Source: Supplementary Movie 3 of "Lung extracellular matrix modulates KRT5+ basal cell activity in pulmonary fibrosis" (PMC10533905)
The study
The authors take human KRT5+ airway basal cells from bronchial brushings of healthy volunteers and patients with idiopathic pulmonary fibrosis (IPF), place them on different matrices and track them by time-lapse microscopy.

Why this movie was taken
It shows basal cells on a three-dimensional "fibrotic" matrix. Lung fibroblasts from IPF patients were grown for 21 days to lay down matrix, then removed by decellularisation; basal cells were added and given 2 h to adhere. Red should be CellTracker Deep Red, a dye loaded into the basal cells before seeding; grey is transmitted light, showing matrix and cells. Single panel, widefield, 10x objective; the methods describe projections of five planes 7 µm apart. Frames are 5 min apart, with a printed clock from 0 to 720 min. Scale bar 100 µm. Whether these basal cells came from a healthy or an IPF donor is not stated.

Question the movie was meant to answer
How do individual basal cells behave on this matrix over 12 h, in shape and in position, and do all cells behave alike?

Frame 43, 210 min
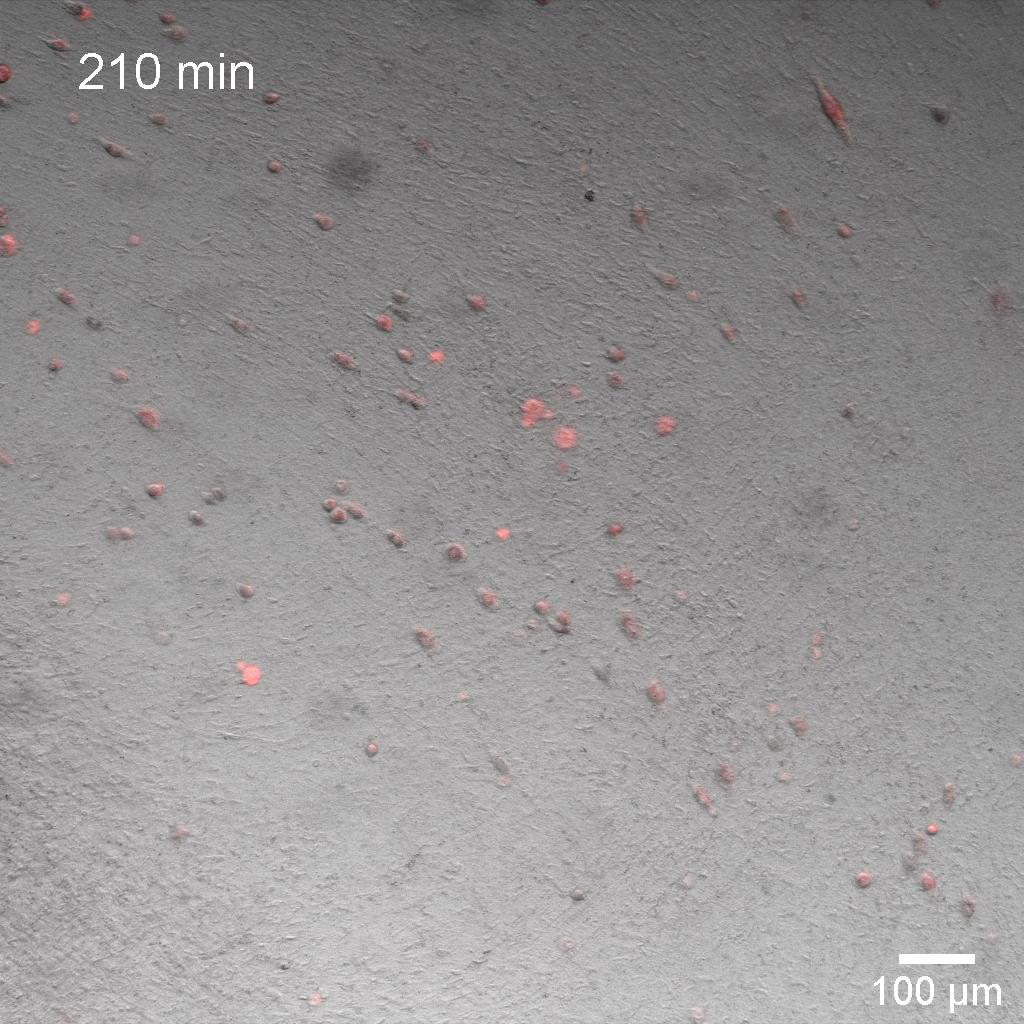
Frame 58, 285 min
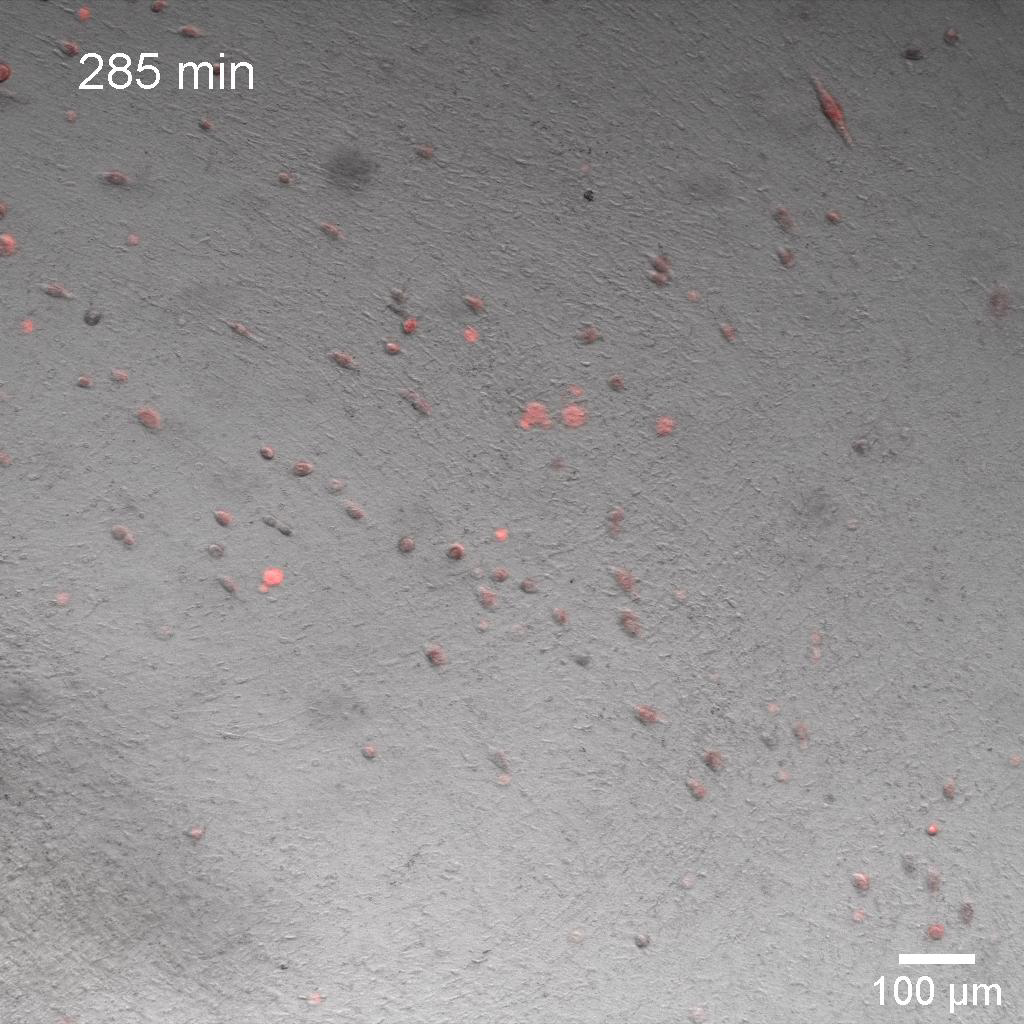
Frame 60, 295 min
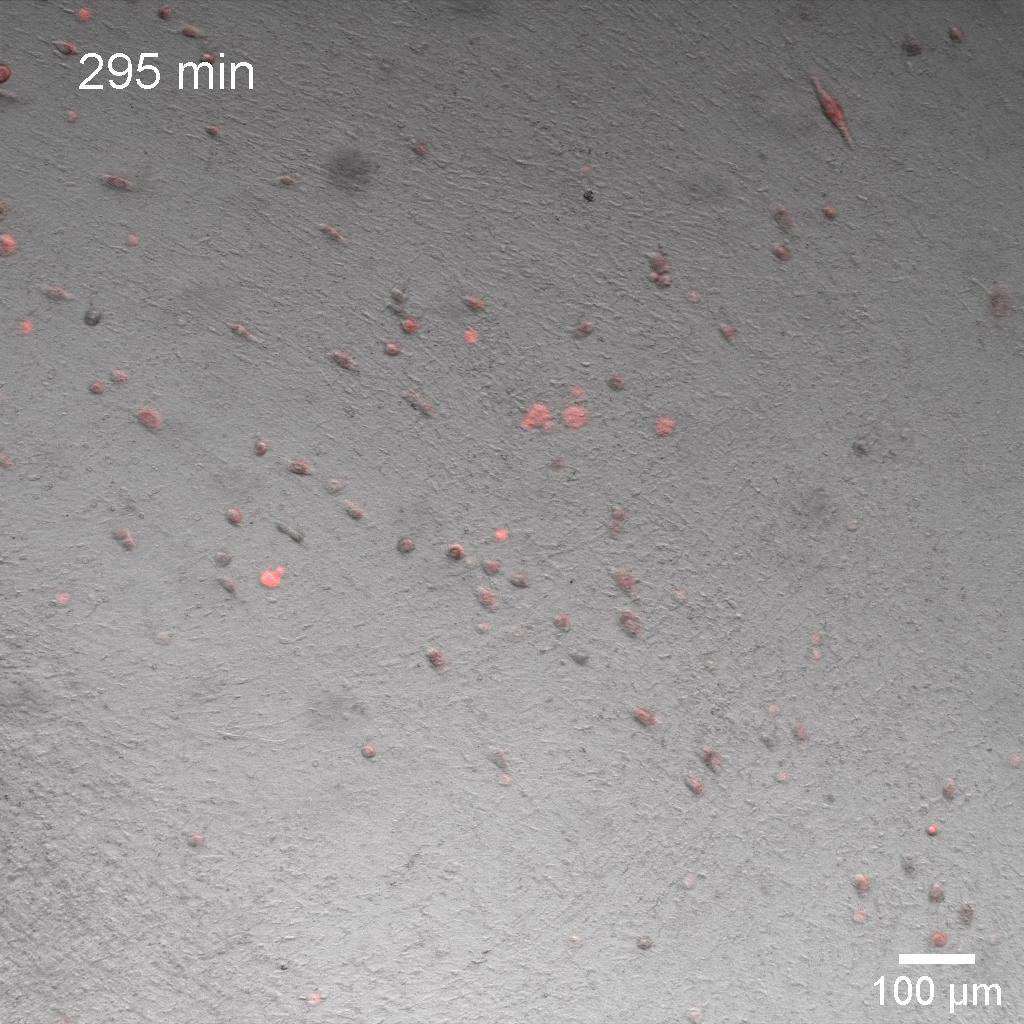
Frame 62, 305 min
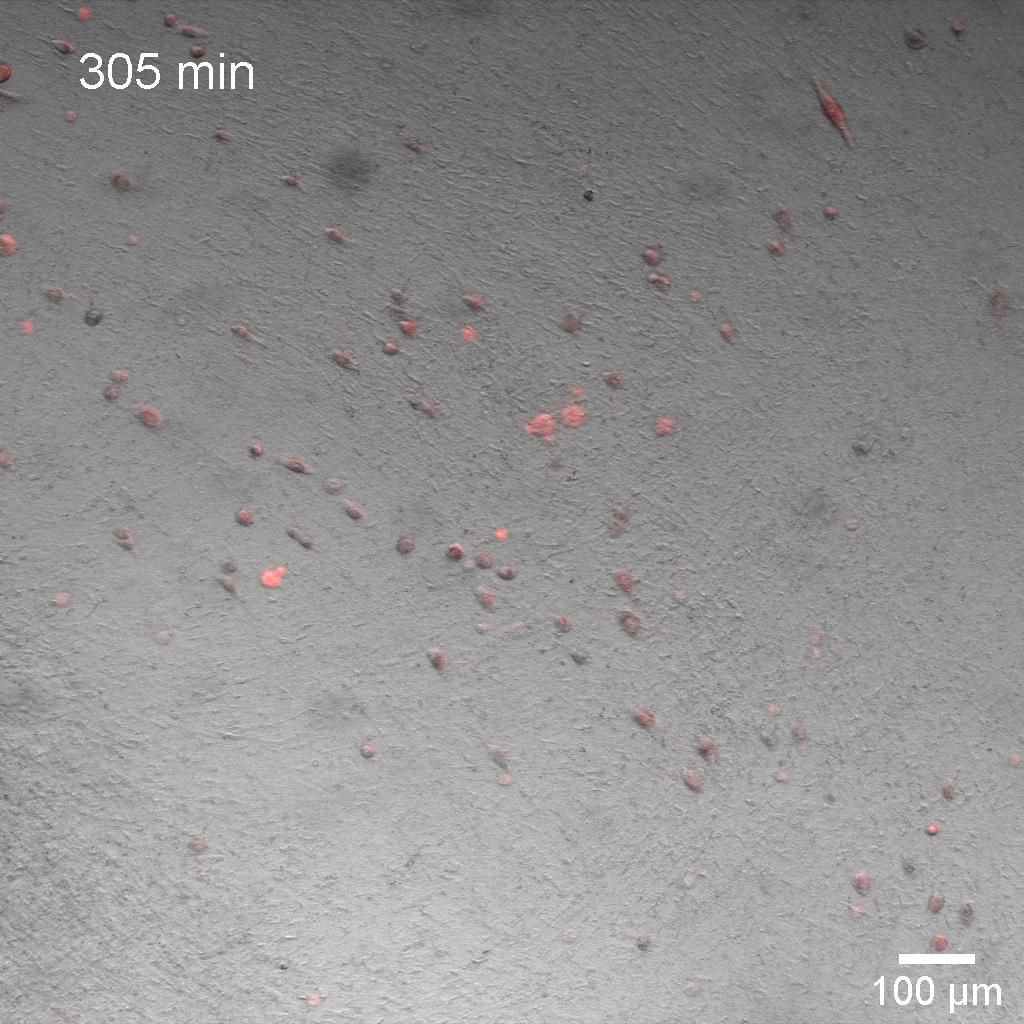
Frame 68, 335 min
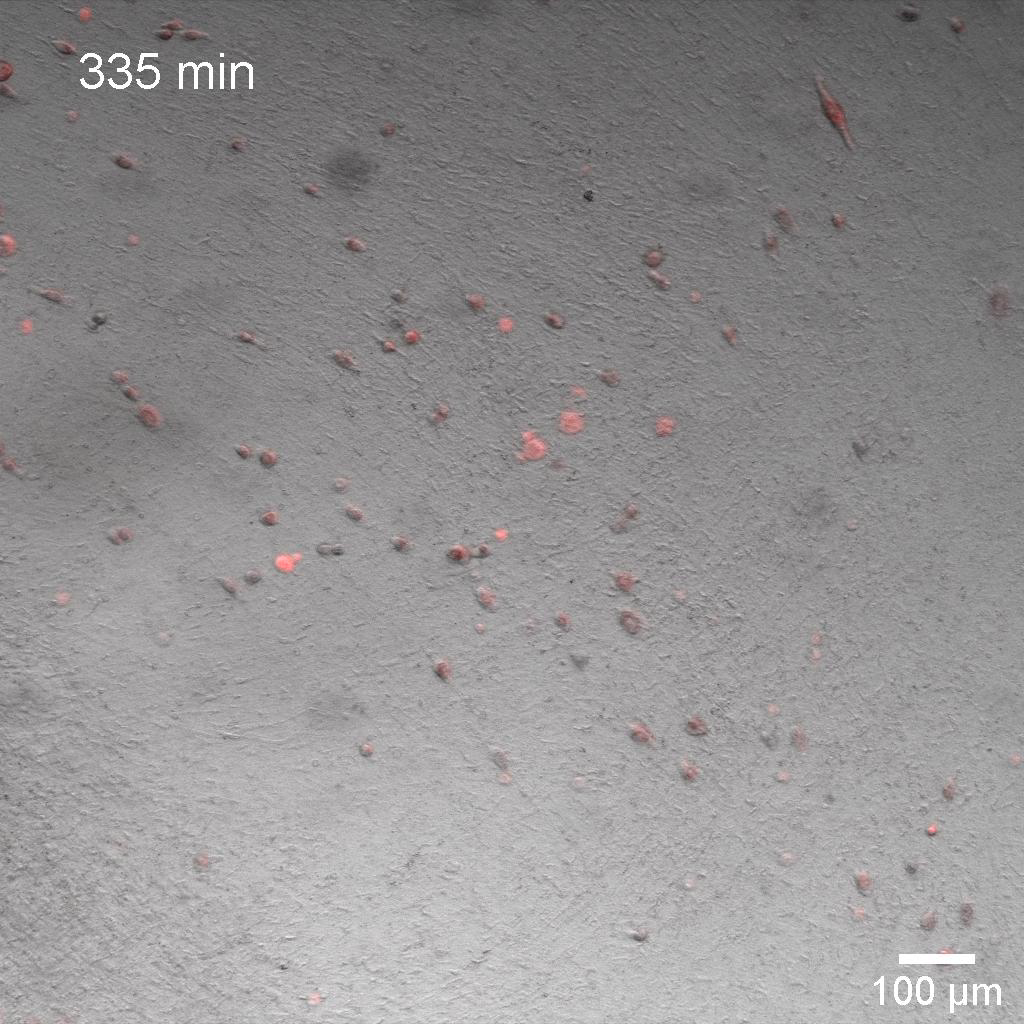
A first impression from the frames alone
Sister cells stay together for hours, then leave in opposite directions along one axis. Seen: pairs probably born at about 135-150 and 220 min stay together for about 3.5-7 h and then part, usually one to the upper left and one to the lower right (355, 370, 470, about 700 min). Inference: this could be late abscission, a junction that fails when the daughters' polarities oppose, or a timed gain of motility in each daughter. Parting long after contact argues against simple contact repulsion.

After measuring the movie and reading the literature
Some sister cells travel together, then part
On scar-like lung matrix, four of seven basal cell divisions found in one movie gave daughters that stayed together for about 3.6 to 7.5 hours and then parted along the diagonal that most cells in the field follow; what holds and releases them is untested.

The test that would settle the mechanism, a marker for bridge or junction, cannot be run on this movie, so the cause of parting is untested. What follows is what can be seen.

The four named pairs are real sisters: each mother rounds up and splits between about 135 and 220 min. The daughters stay together about 325, 240, 215 and 450 min and part along the upper-left to lower-right diagonal. The last parts nearer 680 than 700 min. Both daughters clearly run in opposite directions in three of the four. Drift is about one pixel.

This is four of seven divisions found. One other pair is still together at the end; one parts after about 165 min as another cell moves between; one after about 45 min beside a third cell. The screen may have missed divisions.

The shared direction is ordinary. Moving cells as a whole follow the same diagonal (axial mean 43 deg, R 0.64), and four of four partings near it would arise by chance about one time in eight. The paper already says cells follow matrix topography. An image-based fibre estimate did not agree with the movement axis and was not used.

The better part is the coupling. Fifteen non-sister contacts had a median near 60 min, seven sister pairs 245 min, but times were read by eye and unblinded, and ranges overlap. Two of the seven pairs travelled about 353 and 291 um as doublets before parting; two others moved only 55 and 20 um. Late gain of motility therefore fails for two pairs, not for all. Parting includes a fast step in three of four, in one after a thin link stretched for some 25 min; the fourth is gradual.

A simple snapping link is not shown. Two pairs had earlier stretched as far or farther without parting, and three were compact shortly before the final parting. Parting speed is close to that of two fast cells walking apart. A link that weakens with time is my best guess at about even odds; plain motility and late-onset contact repulsion remain open.

No other movie tests it: Movie 4 shows no division, Movie 2 one cell, Movie 1 is covered by tracks. Figs 4 and 5 and the text passages read do not analyse division. Long sister linkage and tension-driven abscission are reported in other cells, known to me here from abstracts only. I score this a new case of a known kind.

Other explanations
1. Regained motility plus a shared axis, with no link (about 25%). For: P2 and P3 barely move before parting. Against: P1 and P4 are fully motile while together. Untested: link marker.

2. Contact repulsion or opposed polarity as the main trigger (about 20%; it could also act on a link). For: both daughters run apart fast in 3 of 4, and compact contact immediately precedes parting in P1, P3 and P4. Against: contact is tolerated for hours. The first reader's argument does not exclude it, because sisters begin in contact and may polarise later.

3. Disturbance by a third cell. Fits P6 and possibly P7, 2 of 7; no cell sits between P1, P3 or P4 when they part.

4. Chance neighbours rather than sisters: excluded for the 4 named pairs by the visible splits.

5. Drift or display artefact: excluded.

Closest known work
The only paper opened is the source, PMC10533905 (passages): same cells and matrix alignment, nothing on sisters in those passages. No outside paper was opened, so the comparisons below are leads from search abstracts only.
- PMC5823655, not opened: force can complete abscission in human fibroblasts after more than 3 h delay. Same: late parting under apparent pulling. Differs: fibroblasts held without adhesion, midbody markers used.
- PMC7594744, not opened: mouse ES sisters stay joined by bridges long after division. Differs: cell type, fate exit.
- PMC9730121, not opened: review of bridge tension and abscission.

Left as possibly new: long shared travel of sister doublets of airway basal cells on fibroblast matrix (2 of 7 here). Three searches are too few to claim absence from print.

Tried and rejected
- Image structure tensor as fibre axis: mostly 0-26 deg, not agreeing with the 43 deg movement axis. It may reflect oblique-light shading, but taken at face value it does not support alignment of parting with fibres; the axis claim is therefore about cell motion only.
- Automatic contact durations: touching cells merge, so tracks only found candidates and times were read by eye.
- P6 automated positions jumped to the bright lobed body and were discarded.
- A pure stretch threshold for parting: contradicted by earlier equal or larger stretches in P1 and P4.
- A check failed on import; a check ended without output.

